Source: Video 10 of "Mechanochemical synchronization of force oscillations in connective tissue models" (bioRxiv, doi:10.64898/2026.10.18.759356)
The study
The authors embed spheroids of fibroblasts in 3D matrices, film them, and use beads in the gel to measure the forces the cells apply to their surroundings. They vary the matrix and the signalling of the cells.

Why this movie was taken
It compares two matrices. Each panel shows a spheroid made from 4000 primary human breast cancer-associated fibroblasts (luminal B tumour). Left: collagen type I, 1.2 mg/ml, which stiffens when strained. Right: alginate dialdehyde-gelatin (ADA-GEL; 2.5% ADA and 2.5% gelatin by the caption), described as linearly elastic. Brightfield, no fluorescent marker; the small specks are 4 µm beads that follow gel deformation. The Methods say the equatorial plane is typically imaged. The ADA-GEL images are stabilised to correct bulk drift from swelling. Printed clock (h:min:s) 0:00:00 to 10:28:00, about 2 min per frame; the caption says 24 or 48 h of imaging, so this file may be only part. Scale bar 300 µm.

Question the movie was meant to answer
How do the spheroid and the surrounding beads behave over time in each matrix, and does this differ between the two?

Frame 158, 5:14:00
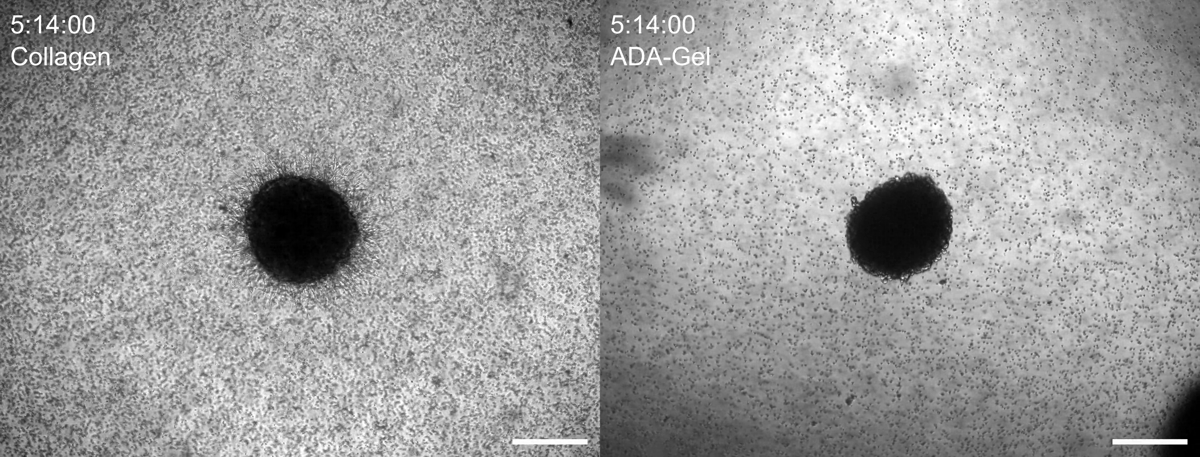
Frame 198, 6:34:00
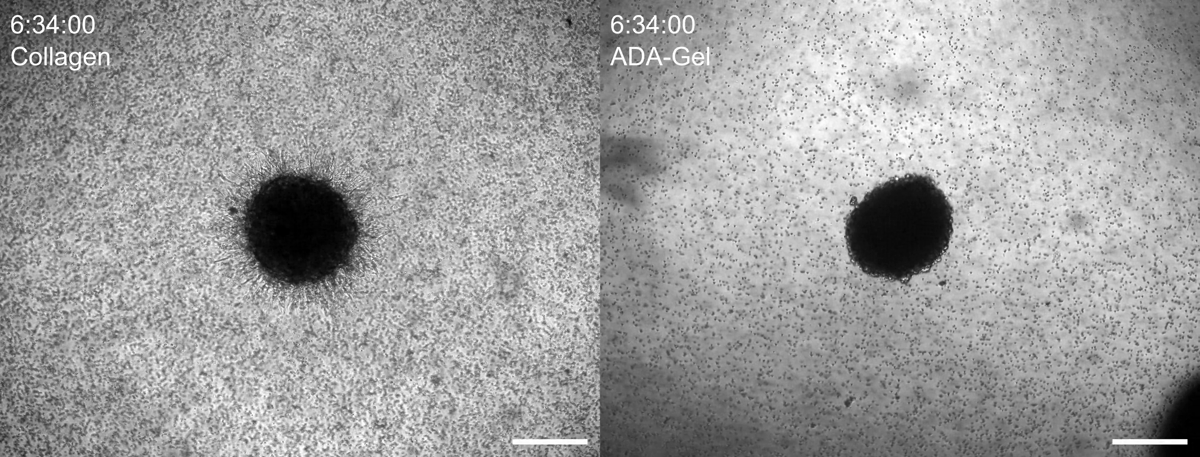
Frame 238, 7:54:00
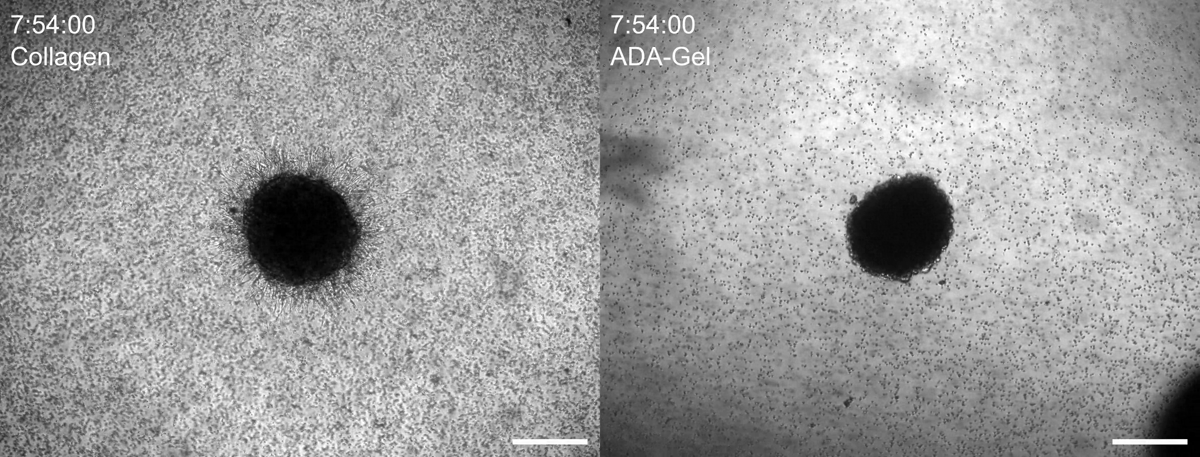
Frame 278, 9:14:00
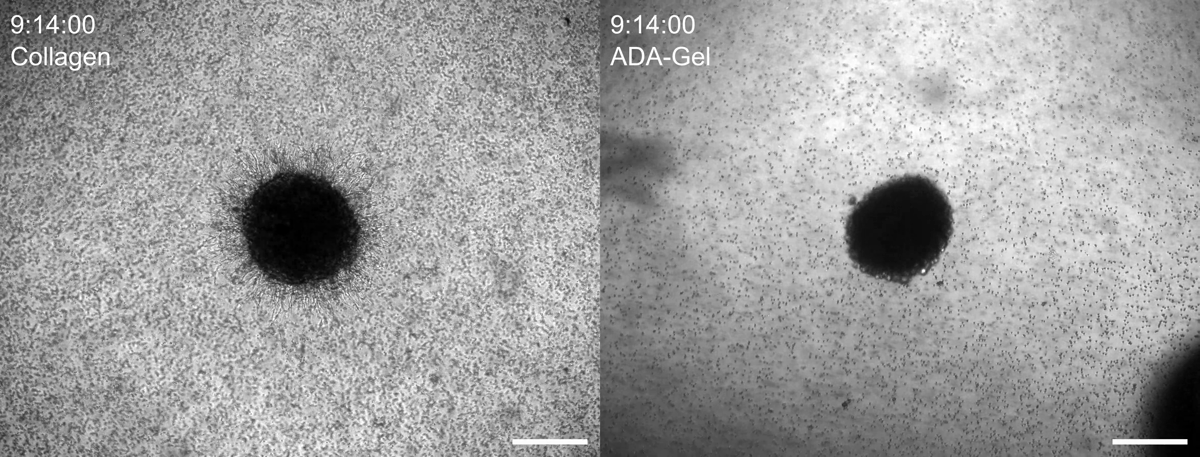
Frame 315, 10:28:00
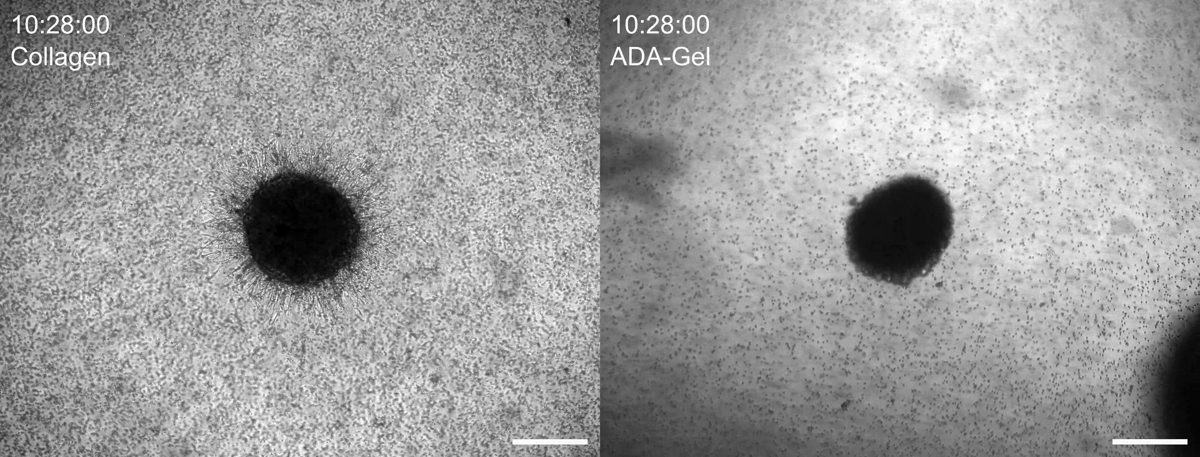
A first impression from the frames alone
The longest pause comes before the largest twitch, as in a load-and-fire oscillator. The intervals in my notes are about 50 to 58 minutes except for one of about 80 minutes. That long pause precedes the strongest event (core squeeze about 9 µm, rebound nearly 5 µm), and the next event, after a normal interval, is smaller (about 3 µm). This is what a relaxation oscillator would give if tension or a contractile signal builds until a threshold is crossed. A fixed clock would not predict it. A skipped or subthreshold event near 8:35 is another reading. With five intervals this is only a suggestion.

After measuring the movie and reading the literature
Longest pause precedes largest twitch, but no threshold
A clump of fibroblasts in collagen made its biggest of six twitches after its one 82-minute pause, but tension had stopped building before that twitch, and only two of four spheroids in longer movies showed bigger rebounds after longer gaps, so a load-and-fire threshold is unlikely.

What could not be tested comes first: there are only five gaps in this movie, no full-rate force traces were available, and nothing here measures calcium, ERK or any cause.

The collagen spheroid twitches six times. Each twitch is a quick squeeze, an outward rebound of nearby beads and a slow inward recovery. Bead tracking places the rebounds at frames 151, 178, 206, 232, 273 and 298, with gaps of 54, 56, 52, 82 and 50 minutes. The twitch after the 82 minute pause is the largest (squeeze 3.25 µm, rebound 5.40 µm) and the next is smaller (3.77 µm). The first reader saw this correctly.

The load-and-fire reading fits poorly. Inward creep had fallen to almost zero before that twitch, when a tension climbing to a threshold should still be rising. The twitch at frame 178, after an equal gain of strain, rebounded half as far. Measured from the level before the squeeze, the drop was 2.15 µm, less than at 206, 232 and 298 (2.69, 2.88, 2.81 µm). What stands out is the squeeze: all eight sectors of the rim moved in one frame step. The published wave speed crosses the rim in about that time, and dropping alternate frames gives 5.41 or 3.24 µm, so synchrony and frame timing contribute. Twitches were also growing throughout. No small twitch hides in the pause.

Longer movies divide. Rebound rises with the preceding gap in 2 of 4 spheroids. In the 4000-cell spheroid of SI Video 14, with 30 twitches, the link is clear (rho 0.65) and levels off near 25 minutes. SI Video 12's control agrees, noisily; the 16000-cell spheroid depends on the detection cut. SI Video 1, with 44 gaps, shows none (rho 0.0), and its longest pauses precede ordinary twitches. In 0 of 4 does rebound predict the next gap, which argues against a fixed threshold. Even the SI Video 14 link vanishes (rho -0.02) when the creep just before each twitch is added back, so a constant pulse riding on a slowing recovery would look the same.

The source paper calls the intervals irregular and suggests that frequent pulses in large spheroids may be smaller because recovery is incomplete. Its Fig. 1c seems by eye to show the pattern. I found no pulse-by-pulse plot in Figs 1, 7, ED4, ED18 or ED19; other figures were not opened. The observation stands; a fixed threshold is unlikely; recovery-dependent twitch size is a modest lead, seen in two of four spheroids.

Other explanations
1. Pulse of constant size on an inward recovery that slows with time (kinematic). For: creep correction abolishes the rebound relation in SI Video 14; creep rate vs gap rho -0.88. Against: at 4 min steps the corrected relation stays positive (0.49-0.60), so it depends on the window; does not explain the squeeze at 272. 0.4, not exclusive.
2. Synchrony or frame timing at frame 272. For: all 8 sectors in one step; decimation changes its size by 40%; paper's wave speeds of about 1300-2300 µm/min in 4000-cell spheroids (Fig. 7b) carry a pulse round the rim in about one frame. Against: far beads also rebound most (2.80 vs 1.03-2.25 µm), and rebound spans three steps. 0.5 as a contributor.
3. Chance plus rising twitch size. For: rebounds rise in order over five events; 1 in 5 chance that the longest gap precedes the largest. Against: the next event is smaller. 0.4 for this movie alone, not exclusive.
4. Fixed-threshold load-and-fire. For: pause, then big twitch. Against: plateau before firing, equal gain with half the rebound, no next-gap relation in 0 of 4 spheroids for rebound. 0.07.
5. Missed mid-pause event: none found. Below 0.05 in the imaged plane.
6. Focus or stage artefact: sharpness dips at about frames 274-276, but core area, rim threshold and beads all show the twitch. Below 0.05.

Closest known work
Nearest, opened: the source preprint itself (listed as PMC13738475; opened by DOI): same oscillations, and the recovery idea at group level. Left as new: only the event-by-event test, positive in 2 of 4 spheroids. PMC3653915 (opened by keyword): periodic Ca2+ oscillations tied to micro-contractions in single myofibroblasts, periods 65-84 s set by stiffness; same cell class, but single cells and tens of times faster, with no size-interval relation in the passages seen. Not opened, abstract openings only: PMC9000090 and PMC7710677 (excitable actomyosin and Rho contraction pulses), PMC7192581 (force method). That response size grows with rest time in excitable tissue is established knowledge; one search gave no direct match.

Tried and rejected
Subthreshold event in frames 240-269, by shell and eight sectors: none; the same measure detects all six visible events. Fixed threshold by next gap: 0 of 4 for rebound; for net drop there are weak exceptions (0.39, p 0.034 in one SI Video 14 shell; 0.32, p 0.034 in SI Video 1 overall, but -0.72, p 0.03 in its 7-12.5 h part), not stable. SI Video 1 net drop vs preceding gap is 0.18 raw, 0.33 (p 0.027) after removing the time trend. SI Video 14 16000 cells: rebound 0.41 or 0.14, net 0.57 or 0.35, by detection cut. SI Video 12 control at 4 min has poorly separated peaks (CV 0.5), so it is weak evidence. SI Video 2, read from the plot: the largest event (9.5 h) follows about 2 h, but a gap of about 6 h precedes a small one (15.6 h), against simple loading. Many tests, no multiplicity correction.

